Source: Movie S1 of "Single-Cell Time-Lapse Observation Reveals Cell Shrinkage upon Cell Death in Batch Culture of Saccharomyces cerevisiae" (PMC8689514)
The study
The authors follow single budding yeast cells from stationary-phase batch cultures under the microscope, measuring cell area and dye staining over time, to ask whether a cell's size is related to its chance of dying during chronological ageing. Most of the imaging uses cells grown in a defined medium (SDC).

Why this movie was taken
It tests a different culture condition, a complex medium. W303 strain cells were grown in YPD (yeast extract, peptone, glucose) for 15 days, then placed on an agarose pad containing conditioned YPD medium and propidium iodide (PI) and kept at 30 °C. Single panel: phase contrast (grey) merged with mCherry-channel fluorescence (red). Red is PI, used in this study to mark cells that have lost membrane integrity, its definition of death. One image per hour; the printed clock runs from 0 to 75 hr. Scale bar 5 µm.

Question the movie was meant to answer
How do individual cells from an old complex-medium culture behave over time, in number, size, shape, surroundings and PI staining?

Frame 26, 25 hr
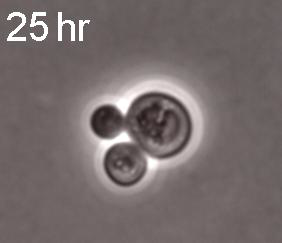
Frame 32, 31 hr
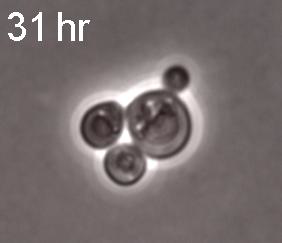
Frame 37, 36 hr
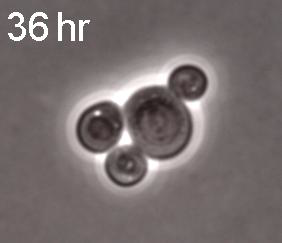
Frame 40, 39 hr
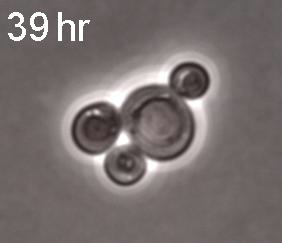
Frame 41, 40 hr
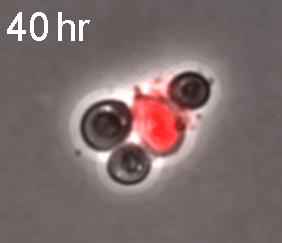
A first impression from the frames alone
A re-growing stationary-phase cell swells, pales and bursts after two budding events. Seen: the mother resumes growth and buds twice. She bulges from 34 h, then enlarges on her free sides and pales from 36 h. Between 39 and 40 h she collapses, becomes strongly PI-positive and sheds material. Her small neighbour does not pale, which argues against a focus artefact. Known: turgor is carried by the wall, so sudden shrinkage with spillage fits mechanical rupture better than a slow leak. Inference: growth out of arrest exceeded her capacity for wall repair or osmotic control, so enlargement preceded death and may have caused it. The hours-long swelling phase could be a visible warning of death. This is one cell, so size as a cause is not shown.

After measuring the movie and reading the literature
An old yeast cell enlarges, then bursts
One two-week-old yeast cell that had resumed growing and made two buds grew another fifth in outline over five hours and then burst within an hour, but it and its daughter had each grown about that fast earlier without dying, so the growth is not shown to be a warning or a cause.

The tests that would show cause are missing: there is no osmotic support, wall rescue, dry-mass measurement or second dying cell. The one spatial test available came out against a firm link: where the mother bulged most did not significantly predict where her outline retreated (12 directions, p 0.33 and 0.10).

What is seen, in 1 of 1 dying cell, is this. A yeast cell kept for 15 days in rich medium sat at about 32 µm2 for 16 h, grew to 42 µm2 by 23 h, and made two buds while staying near 40-43 µm2. From 34 to 39 h she enlarged to 52.5 µm2. By 40 h she had collapsed, taken up the dye strongly and scattered particles, with no dye rise in the frames before. All three neighbours moved toward her in that one frame, by 3 to 9 px, while the background moved less than 1 px. Sudden rupture fits this well, though hourly frames cannot order leak and collapse.

The enlargement is real but not distinctive. The same cell gained the same 21-22% in five hours when she first revived, and lived. Her first daughter gained 20% in five hours and lived. The last episode is the largest in absolute area, the outline was uneven, and no third bud came. These leave room for a fatal overgrowth, but ordinary growth of the next cycle with a separate fatal event is at least as likely. I put the first reader's causal reading at about 30%.

The paling is also real but narrower than described. It lies in a central disc, probably the vacuole; cytoplasm at the free edge kept its grey level, so whole-cell dilution is unlikely. Similar paling came earlier in the mother and in the daughter without death. It is not a usable warning here.

The source paper already reports regrowth with budding and bursting with particles for this movie; it does not mention the enlargement or the disc. Its averaged defined-medium cells do not enlarge before death. The nearest other work says that cells dying after no or one bud usually grew greatly first, and that death is a sudden shrinking. What is left is one revived stationary-phase cell with a similar order of events ending in a burst. W303's altered SSD1 makes a weak wall plausible but is untested.

The deciding test is to follow many revived cells at minutes per frame, with a vacuole marker, with and without sorbitol, comparing growth before rupture with growth in survivors of the same size.

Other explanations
(a) Ordinary growth of the next cycle, with an unrelated fatal event: about 50%. For: same 5 h relative gain as at 17-23 h; it starts when bud 2 appears to finish. Against: uneven outline; no third bud within 10 h of the second.
(b) Enlargement beyond the wall's capacity, as the first reader proposes: about 30%, evidence above.
(c) Vacuole expansion and rupture: about 20%, can overlap with (a) or (b). For: paling confined to the central disc. Against: disc-area fits were unstable and stayed near half of cell area; no vacuole marker.
(d) Whole-cell dilution: about 10%. Against: peripheral cytoplasm does not pale.
(e) Focus or drift artefact: under 5%.
(f) Light, dye or pad stress: cannot be excluded; no control.

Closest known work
Nearest: PMC5132237 (passages opened). Replicative ageing in a chip: rare original-cohort cells that died without dividing or after one bud 'in general' underwent 'a large growth prior to death', and size rises much more directly before death; death is a sudden shrinking. Same: growth, then sudden size loss. Differs: not revived stationary-phase cells, no rupture in the passages read. Left as new: one revived stationary-phase cell showing enlargement, a pale central disc and then a burst.
PMC8689514 (opened): same movie; regrowth and burst reported, enlargement not.
PMC6386581 (passages): oversized G1-arrested yeast with diluted cytoplasm; enforced arrest, no burst in passages read.
PMC9790081 (passages): W303 ssd1 truncation is toxic to mpt5 mutants and diploids entering stationary phase; wall background only.
PMC8703914 (passages): wall-integrity mutants lyse, rescued by osmotic support; mutant only.
PMC3805531 (passages): fission yeast klf1 mutants stay large and swollen when fed after long quiescence; mutant only.

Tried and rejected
Rupture at the most bulged wall: tested and not supported; the outline detector agreed with the fitted outline before the burst (median difference 0.26 px), but overlap with neighbours, debris and 12 directions limit it. Swelling as specific to death: against it, equal earlier growth in the mother and in daughter 1. Paling as a death warning: against it, earlier paling in both. Whole-cell dilution: no paling at the free edge. Disc-area growth: fits unstable, not used. Focus or drift: rejected. Non-circular fit to daughter 2 failed before 39 h and was replaced by circles. Size threshold: not testable, no survivor reached the mother's final size. The paper by Miles and others on Ssd1 and recovery from quiescence was searched for and not found as full text.

